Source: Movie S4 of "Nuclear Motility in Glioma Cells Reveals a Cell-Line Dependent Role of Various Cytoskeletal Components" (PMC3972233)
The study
The authors place rat C6 and human U87 glioma cells on narrow printed fibronectin stripes (200 µm long, 5 µm wide), which force the cells into an elongated shape. They track the nucleus, centrosome and cell ends, and use inhibitors to test the roles of actin, microtubules and motor proteins.

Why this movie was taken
It is part of the live imaging of the nucleus and centrosome in the same cell. It shows U87 human glioma cells stably expressing GFP-centrin-2, a centrosome marker, on the fibronectin pattern; no drug treatment is mentioned. The grey image is phase contrast. The GFP signal itself is not shown: the red dot is the manually tracked centrosome position of one cell, overlaid on the image. Neighbouring cells have no dot. The nucleus has no coloured label. Single panel, 141 frames, printed clock from 0.00 to 11.66 hours (about 5 min per frame). Scale bar 20 µm.

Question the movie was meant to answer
How do the positions of the nucleus and the centrosome relate to each other over time in a U87 cell confined to a narrow stripe?

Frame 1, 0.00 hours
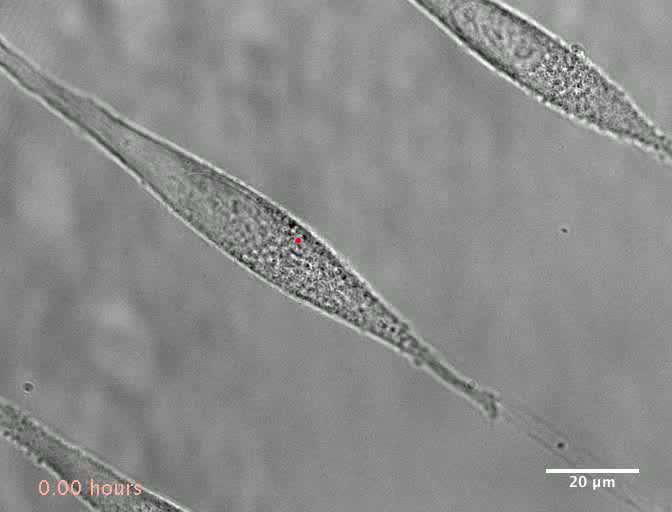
This U87 glioma cell is stretched along a 5 µm fibronectin stripe, where integrin adhesions confine it to an almost one-dimensional spindle. Its nucleus is the largest cargo it must move. In other migrating cells, actomyosin contraction and microtubule motors such as dynein, linked to the nuclear envelope, push or pull the nucleus. The centrosome usually organises the microtubules, and it often sits ahead of the nucleus in migrating neurons, though its position varies in other cell types. The movie asks whether the two organelles keep a fixed order and spacing here, or move independently.

At the start the cell is elongated and in interphase. The nucleus, a smoother, faintly outlined oval, fills the wide part of the body. The tracked centrosome lies off one end of it, in cytoplasm packed with granules, probably vesicles, lysosomes and mitochondria gathered around the microtubule-organising region. The neighbour with a clear nucleus has its granules on the same side.

The end on the centrosome's side tapers to a thin process, with fine strands beyond it that resemble retraction fibres. It may therefore be the trailing end, which would put the centrosome behind the nucleus, but the opposite end lies out of view and one frame cannot show direction.

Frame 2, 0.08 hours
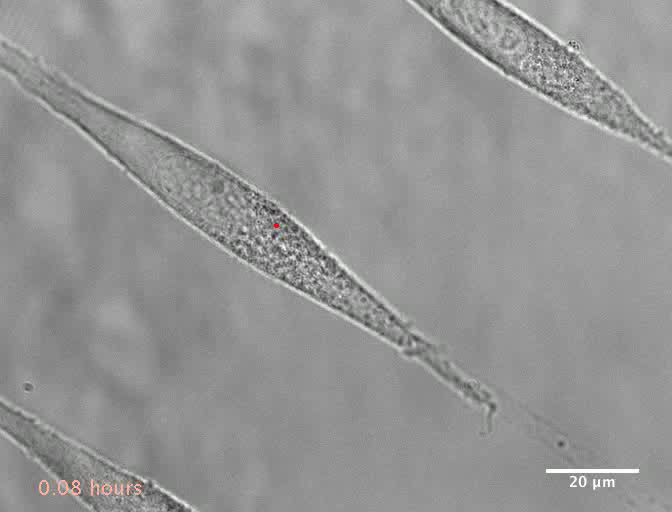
The cell is hauling its body away from the tapered end, and the nucleus and centrosome travel together. Both shift about 6 µm in five minutes, the nuclear region by roughly as much as the tracked centrosome, so their order and spacing hardly change. A particle fixed to the glass stays put, so this is not stage drift; the neighbour above moves the same way, by roughly 3-4 µm.

The granular cytoplasm and the widest part of the cell shift with them, so the two organelles seem to ride with the bulk cell body rather than slide through still cytoplasm. Meanwhile the tip of the thin process stays nearly in place, its base looks narrower, and a small hooked strand now hangs from the tip. This strengthens the reading that this is a still-attached tail, with the centrosome behind the nucleus for this step.

Actomyosin contraction behind the nucleus could push the body forward, or forces from ahead, through actin or dynein and microtubules, could pull it. One step cannot separate these.

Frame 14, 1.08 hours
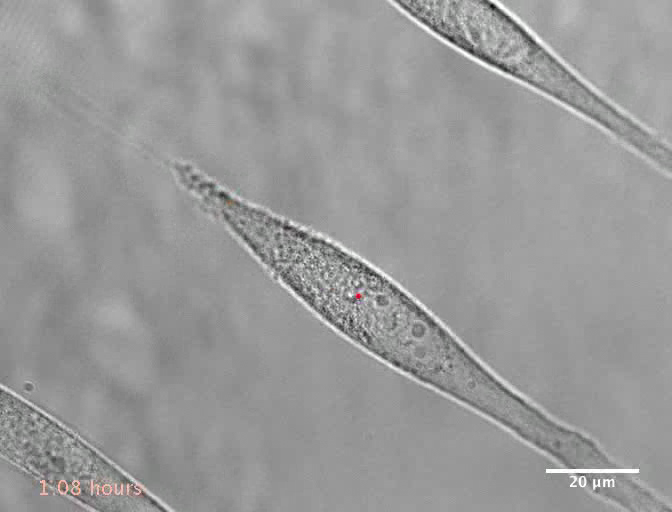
The cell has reversed direction, and the nucleus and centrosome have swapped order along the stripe. Until about 0.58 hours the body keeps moving its original way, carrying the centrosome roughly 28 µm. The tail first snaps back about 20 µm (0.17 hours), then re-extends past its old reach by 0.42 hours, so the new front starts before the body turns. By 0.50 hours the centrosome already lies over the nucleus, while the old front still holds. That front then lets go twice: near 0.67 hours and, after regrowing as a ragged, blebby process, again near 0.92. The centrosome covers about 50 µm between 0.58 and 1.08 hours, with steps of 14 and 20 µm at these two recoils.

Afterwards the nucleus leads into the broadened new process, with centrosome and granules behind, so their shared movement in the earlier step did not reflect a fixed order. The nucleus thus moves relative to the centrosome, which argues against simple centrosome-led pulling in this reversal.

Probably, loss of adhesion at the old front lets actomyosin tension draw the body toward the new one. Dynein or actin forces acting directly on the nucleus could contribute.

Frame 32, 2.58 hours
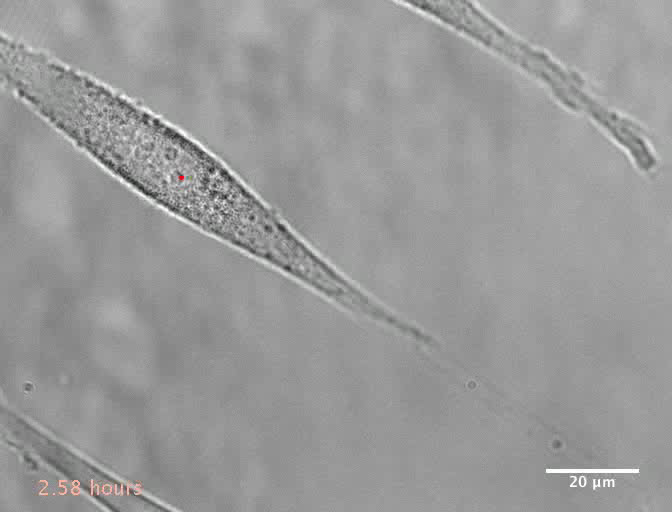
The cell reverses again and returns along its stripe, and the nucleus appears to turn before the centrosome. Until 1.33 hours the nucleus still leads. By 1.58 hours it has hardly shifted, or moved slightly back, while the centrosome and granules are about 20 µm further on, on its other side. The old tail is already re-extending and lengthens by roughly another 30 µm by 1.83 hours, so protrusion again precedes body reversal. The old front then recoils twice, near 1.75 and 2.08 hours, blebbing and regrowing in between, and the centrosome jumps 20 and 18 µm at these releases. Over the hour the body travels about 90 µm, nucleus first and centrosome behind.

This second swap mirrors the first, suggesting that the leading nucleus follows repeated switches in cell polarity. Probably, the new process provides traction once the opposite adhesions release; a direct pull on the nucleus remains possible.

By 2.58 hours the centrosome has closed in on the rear edge of the nucleus, and the rear end, after withdrawing, has regrown a thin process of about 12 µm. The neighbour above also reverses, then re-extends its process.

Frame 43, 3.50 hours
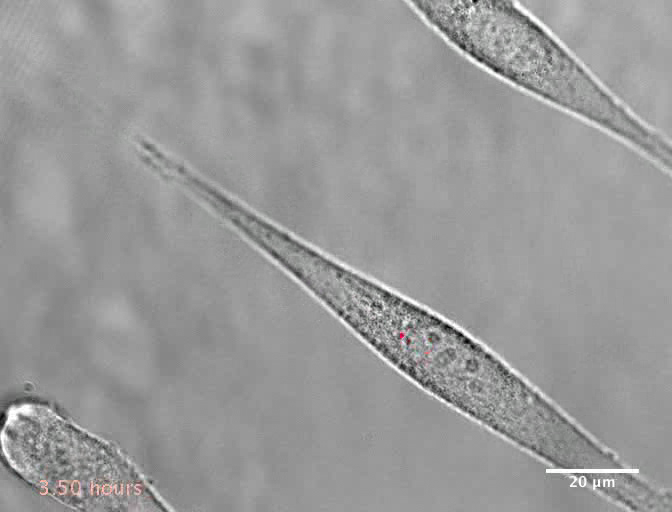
The cell reverses a third time, and the nucleus and centrosome pass each other. By 2.75 hours the former tail has re-extended by about 20 µm. The nucleus, marked by its nucleoli, is already moving toward that process, while the centrosome and granules shift roughly 15 µm toward the old front and end up behind it. Such opposed movement rules out rigid coupling and makes a leading centrosome towing the nucleus unlikely here.

Next the old front detaches: its end recoils about 30 µm between 2.92 and 3.00 hours, and the centrosome moves some 22 µm with the body. This looks like stored actomyosin tension released as adhesions fail, though active pulling from the new front probably adds to it. The nucleus leads, its rounded front rim near the base of the process.

After 3.33 hours the nucleus creeps on only a few µm, while the centrosome steps about 7 µm forward and then 6 µm back at its rear edge, though hand tracking may account for some of that. The trailing tip has begun re-extending, by roughly 13 µm since 3.17 hours. Earlier reversals began this way, so another may be coming. The lower neighbour abruptly pulls in one end and begins to round up.

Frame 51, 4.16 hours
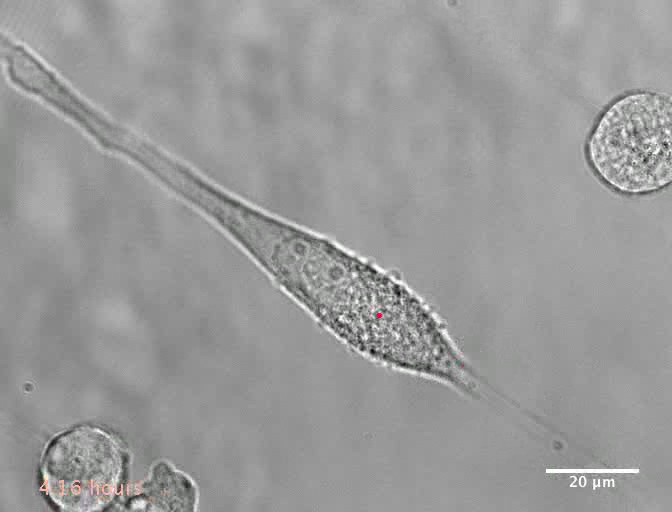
The cell reverses a fourth time, and here the nucleus and centrosome trade places before the old front lets go. Between 3.58 and 3.75 hours the centrosome and its granules shift about 19 µm past the nucleus toward the old front, while the nucleoli move roughly 7 µm the other way. The old front is still extended, so its recoil cannot cause this swap. Released tension moves the body, but an active force probably reorders the organelles first, through actomyosin flow or dynein on the nucleus.

Both organelles then nearly pause until 4.00 hours, while the new process grows about 25 µm by 3.92. After that the old front frays and recoils, about 28 µm in the last five minutes, leaving retraction fibres and a blebbing rear. The nucleus and centrosome move together, roughly 20 µm, with the nucleus leading.

The neighbours are dividing. The lower one rounds up by about 3.6 hours, stays round and anchored by retraction fibres, then splits into two bodies between 4.08 and 4.16 hours, as expected for mitosis ending in cytokinesis. The upper one has also rounded, with no visible nucleus, and is probably in mitosis too.

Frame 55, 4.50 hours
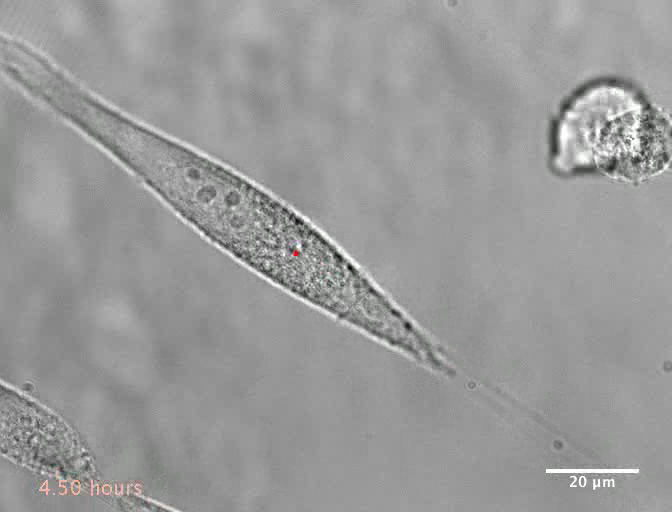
The cell carries on in its current direction, with the nucleus leading and the centrosome following at a slightly wider spacing. Over 20 minutes the leading nucleolus advances about 27 µm and the centrosome about 22 µm, so they share most of their motion, though some of the added gap could be nuclear stretching or rotation. The rear blebs smooth out by 4.25 hours, suggesting that cortical pressure eases once the recoil is over.

The rear end then briefly re-extends, by roughly 13 µm until 4.33 hours, its tip becoming knobbly, and is withdrawn by about 19 µm by 4.50 hours. The nucleus never turns, so tail re-extension alone does not predict reversal. Probably the new end must adhere and bear traction to compete with the established front.

The lower daughter cells flatten and elongate along their stripe within about ten minutes of splitting; in other cells daughters re-spread along the mother's retraction fibres (PMC7614879). The upper neighbour, round since about 3.6 hours, abruptly becomes two overlapping bodies at 4.50 hours, one clear and refractile, one granular. This is probably its own cytokinesis, with one daughter lying partly over the other, though its chromosomes cannot be seen.

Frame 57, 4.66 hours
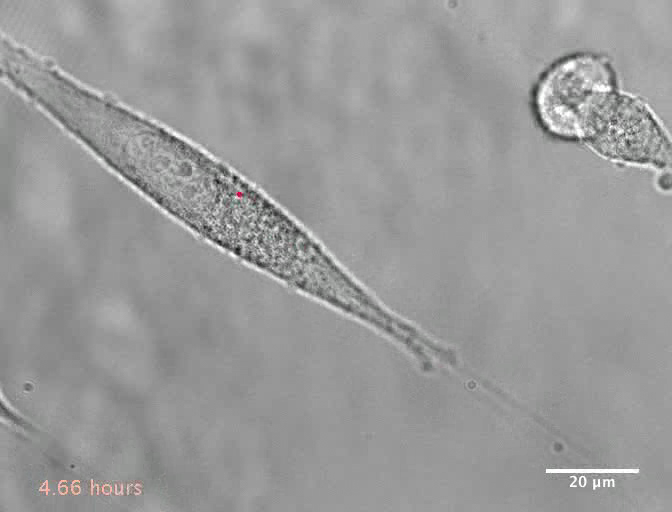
The cell keeps travelling in the same direction, but the centrosome now catches up with the nucleus. Over ten minutes a nucleolus advances roughly 11 µm at a steady pace, while the centrosome covers about 17 µm along the stripe and drifts toward one side of the cell. Their separation falls from roughly 18 to 13 µm, without a swap. The wider spacing noted before was therefore temporary, suggesting an elastic or motor-limited link. Dynein pulling on microtubules, or contraction of the rear cytoplasm, could close the gap.

The rear tip stays almost in place as the body leaves it, so the rear is drawn into a thin tail with a forked, knobbly end, probably held by remaining adhesions. Small bumps also appear along the front process; they may be minor blebs, but the front is partly out of view.

Above, the two probable daughters stay overlapped: the granular one begins to elongate along the stripe, while the other remains round and regains granular contents. Unequal re-spreading after division fits this better than cell death.

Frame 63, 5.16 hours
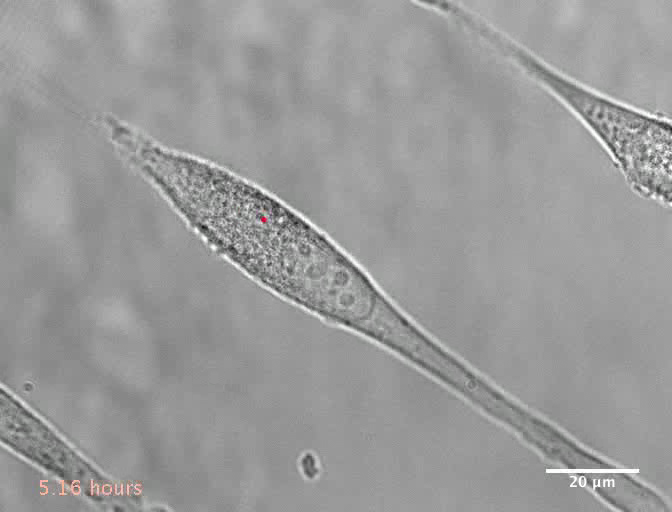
The cell reverses a fifth time, and the centrosome passes the nucleus before the body turns. Until 5.00 hours the centrosome keeps moving toward the old front, about 27 µm at a steady 5-7 µm per frame, slipping past along one side of the nucleus. The nucleoli first creep forward, then shift slightly back. I therefore correct my last note: the shrinking gap was the start of a swap, not recovery of an elastic link. A lasting directed force seems likelier, perhaps dynein at the old front pulling on microtubules or cytoplasmic flow carrying the granules too.

Meanwhile the former tail re-extends by about 20 µm, so protrusion again precedes reversal. The old front then lets go: between 5.00 and 5.08 hours its end recoils into view, leaving retraction fibres, and both organelles jump roughly 30 µm. The nucleus now leads, advancing further as the centrosome slows.

Above, one probable daughter stretches out a long process along the stripe, while the other sits against it as a ragged, blebbing, granular mass. Blebbing is common as cells leave mitosis, and the two outlines can no longer be separated clearly.

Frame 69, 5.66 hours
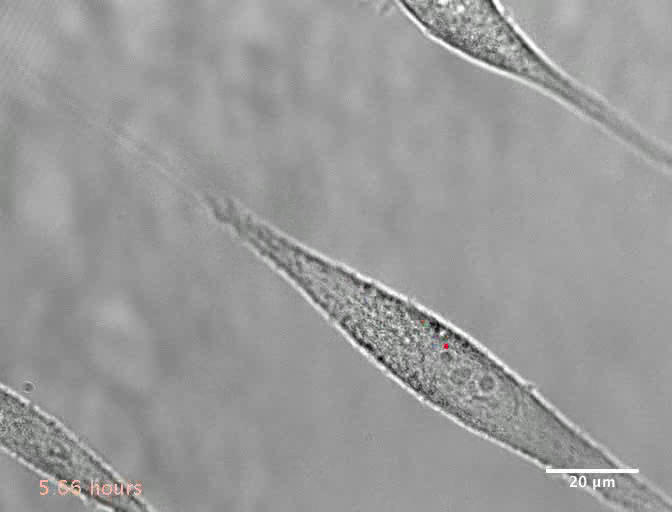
The cell completes its fifth reversal by releasing its old front, then migrates with the nucleus ahead and the centrosome closing in behind. Until 5.25 hours both organelles creep forward while that end holds. Its tip then recoils about 31 µm in five minutes, leaving retraction fibres, as the centrosome jumps about 19 µm and the nucleoli about 15 µm. Such a sudden, shared step fits tension released when the last adhesions fail, with the new process already extended to receive the body.

Steadier travel follows at roughly 4-7 µm per frame, while the rear tip alternately re-extends and withdraws without turning the body. The centrosome-to-leading-nucleolus distance falls from about 21 to 12 µm. This asymmetric movement suggests rear contraction or dynein drawing the centrosome forward; it could precede another swap, but none has occurred.

The upper cell also recoils, then extends a process behind it by about 27 µm in ten minutes.

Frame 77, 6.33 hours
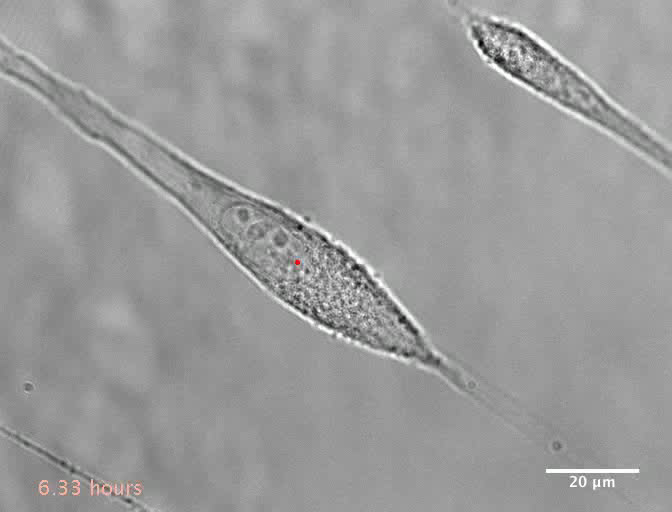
The cell reverses a sixth time, and the approaching centrosome noted before again precedes a swap. The centrosome advances about 26 µm toward the old front until 6.00 hours, fastest before 5.91. The nucleoli first move with it, then turn back by about 7 µm between 5.75 and 5.91 hours. The granules also shift past the nucleus, favouring flow or sorting of cytoplasm over movement of the centrosome alone.

The former tail lengthens by about 47 µm by 6.08 hours, while body movement is still slow. The nucleoli then travel about 31 µm in ten minutes as the old front recoils into view, leaving retraction fibres, which suggests released actomyosin tension adds to traction from the new process.

The centrosome mark falls over the nucleus at 6.08 hours but lies far behind it at 6.25; with the granules still behind, a tracking error is possible. By 6.33 hours it is only about 6 µm behind the nearest nucleolus after jumping some 35 µm, against 13 µm for the nucleoli, so close spacing can return abruptly.

The upper neighbour's far end also recoils into view.

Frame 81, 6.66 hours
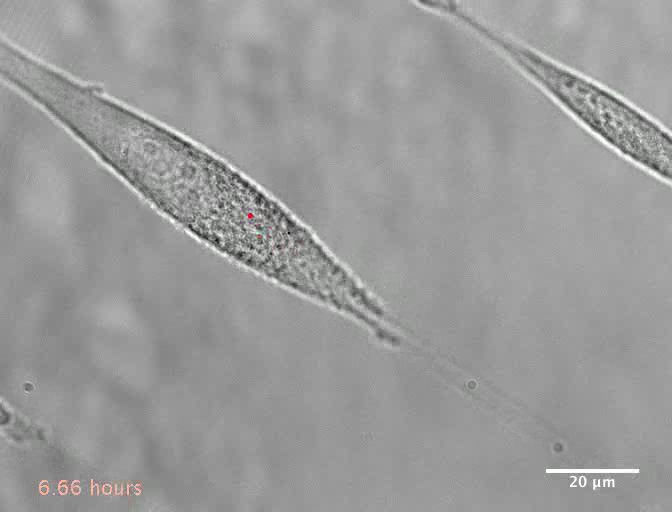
The cell completes its sixth reversal by shedding its old front, then settles into slower travel with the nucleus leading more clearly. By 6.41 hours the rear has recoiled about 17 µm into a blebby stub, leaving retraction fibres, while the nucleoli jump about 14 µm and the centrosome only about 9 µm. The surface bumps then fade, consistent with actomyosin tension relaxing after release.

The centrosome next stalls for five minutes as the nucleus keeps creeping forward, then resumes at about 2-4 µm per frame. Its gap to the nearest nucleolus grows from about 6 to 17 µm by 6.50 hours, then roughly holds. The close spacing I noted last was therefore momentary. A centrosome towing the nucleus would not lag this way; force on the nucleus itself, or contraction of cytoplasm around it, fits better.

The rear tip briefly re-extends and withdraws without turning the body. The upper neighbour moves away while regrowing its trailing process by about 24 µm, and the lower neighbour's process retracts.

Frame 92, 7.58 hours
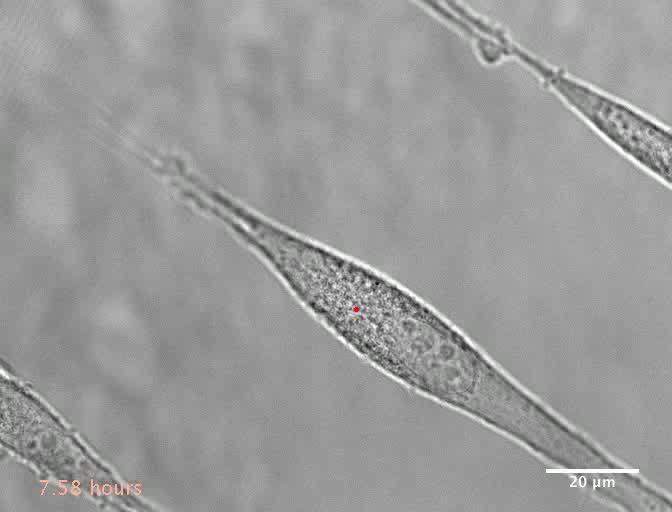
The cell reverses a seventh time, and the nucleus again turns while the centrosome still moves toward the old front. By 7.00 hours the former tail has re-extended about 32 µm along the track of its retraction fibres. The centrosome advances about 20 µm by 7.08 hours, until it lies over the middle of the nucleus; the nucleus, after creeping forward, has shifted back by roughly 8 µm.

By 7.16 hours the old front has recoiled into view and the nucleus leads, having moved roughly 30 µm in that one step against 20 µm for the centrosome, which completes the swap. The granules end up beside the centrosome, so the cytoplasm re-sorts around the nucleus. The nucleoli then advance about 5 µm while the centrosome stays still, again favouring force on the nucleus itself, perhaps actomyosin or dynein.

The rear end briefly regrows, then recoils about 38 µm by 7.41 hours; both organelles jump about 20 µm, as expected when adhesions fail under tension. It has since re-extended by roughly 16 µm as the body moves on, so another reversal is possible but not assured. The upper neighbour also re-forms a thin tail, now bearing a rounded bleb or vesicle.

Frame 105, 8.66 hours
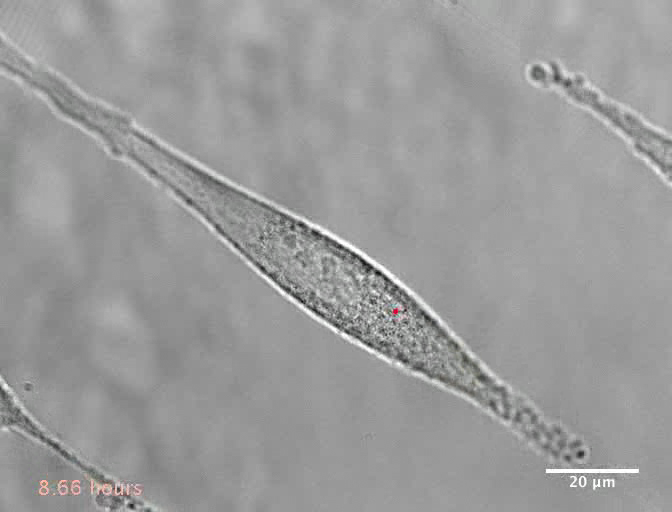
The cell reverses an eighth time, and the centrosome starts past the nucleus ahead of most granules. Between 7.58 and 7.75 hours it moves about 26 µm along one side of the nucleus, 23 µm of it in the first five minutes, reaching the front half but not the rim. The nucleoli move only a few µm and most granules remain behind, though a few already lie beyond the rim. If that jump is not a tracking error, bulk cytoplasmic flow alone cannot explain it; microtubule pulling on the centrosome, perhaps by dynein, fits better.

The centrosome clears the nuclear rim by about 8.16 hours as granules gather around it. The tail, which recoiled about 23 µm at 7.75 hours, re-extends by at least 40 µm. By 8.33 hours both organelles drift slightly back, with the old front still extended. By 8.50 it has recoiled into view, leaving retraction fibres, and nucleus and centrosome jump together by about 25-30 µm, consistent with released tension. The nucleus leads as travel slows, and the knobbly rear regrows about 18 µm.

Above, a gap separates a departing cell body from a bulb-tipped process, so two cells now share that stripe, as expected if the upper neighbour divided.

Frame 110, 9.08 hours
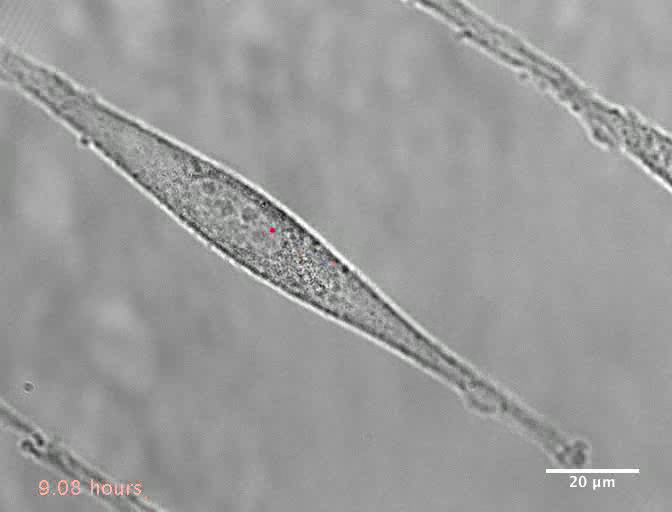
The cell keeps migrating in the same direction, with the nucleus still leading, and the centrosome is closing in from behind. Over 25 minutes the nucleoli advance about 20 µm and the centrosome about 32 µm, slowing and then speeding up again, so its gap to the nearest nucleolus falls from about 18 to 6 µm. The centrosome has moved out ahead of most of the granules and now lies at the rear edge of the nucleus. This again argues against bulk cytoplasmic flow alone. Dynein pulling on microtubules, from the nuclear envelope or the cortex ahead, is a plausible cause.

The rear end recoils about 15 µm by 8.75 hours, leaving retraction fibres, then steadily re-extends to about its former reach while the body moves away, forming a thin tail with a small side bleb. An approaching centrosome plus tail regrowth has preceded earlier reversals, but neither organelle has turned.

The upper bulb-tipped process advances as a second process comes into view and meets or overlaps it, supporting my suggestion of two cells.

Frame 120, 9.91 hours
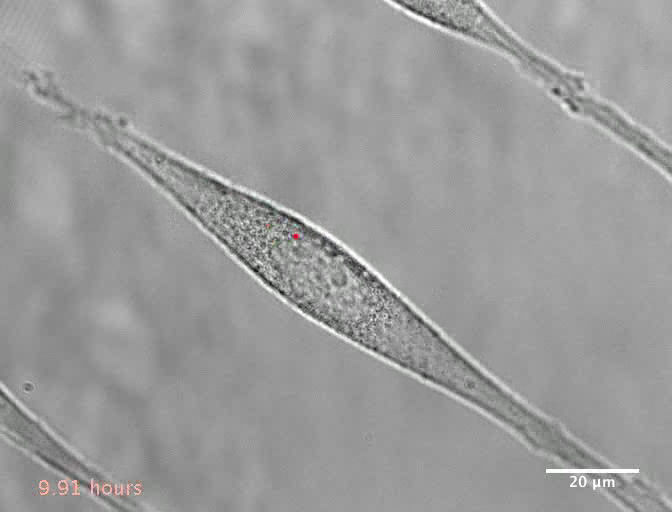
The cell reverses a ninth time, but its centrosome has not fully passed the nucleus when the old front lets go. Until 9.50 hours the centrosome creeps about 16 µm toward that front along one side of the nucleus, which moves less. Granules already gather beyond the nucleus, so this time some of them lead the centrosome; the order seen in the eighth reversal is not fixed. Cytoplasmic flow and microtubule pulling may both contribute.

By 9.66 hours the old front has recoiled at least 30 µm into a blebby stub. The nucleus travels very roughly 27 µm and the centrosome about 15 µm, which completes the swap, as if force acts more strongly on the nucleus. The former tail, nearly static until 9.50, now extends out of view, though another cell's process may overlap it.

Both organelles then advance slowly, with the centrosome 12-13 µm behind a nucleolus. Meanwhile the rear tip regrows about 20 µm, another possible but uncertain prelude to reversal. The upper neighbour advances and then reverses too.

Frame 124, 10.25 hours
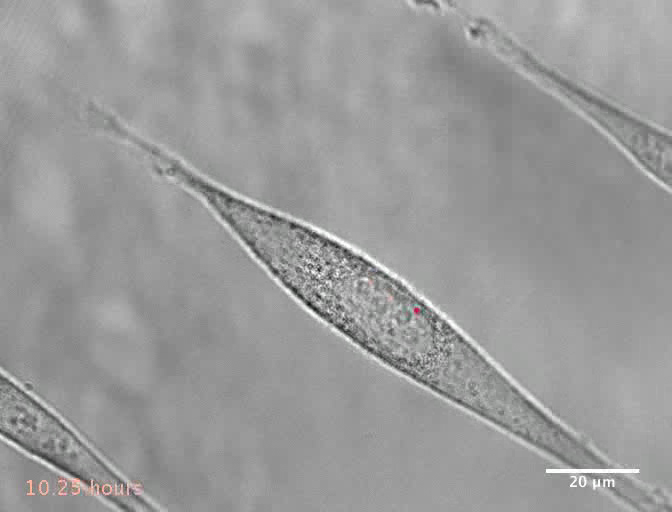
The centrosome slips past the middle of the nucleus while the cell keeps travelling in the same direction, so a swap may be starting before any reversal. It moves about 30 µm along one side of the nucleus, some 19 µm of it in the first five minutes, then slows to 2-3 µm per frame, still several µm short of the front rim. The nucleus advances only very roughly 15 µm. Most granules stay behind it, with a smaller group ahead, which again favours microtubule pulling, perhaps by dynein, over bulk flow, although a tracking error could exaggerate the first jump.

The rear tip holds until 10.00 hours, then recoils about 40 µm in two steps, leaving a retraction fibre. Neither organelle jumps during the larger second step, so tail release does not always throw the body forward. By 10.25 hours a thin process has regrown roughly 25 µm, so a reversal is possible, but the nucleus has not turned.

Above, the bodies part, leaving a fine strand between them, which supports two separate cells; the remaining one then re-extends toward the other.

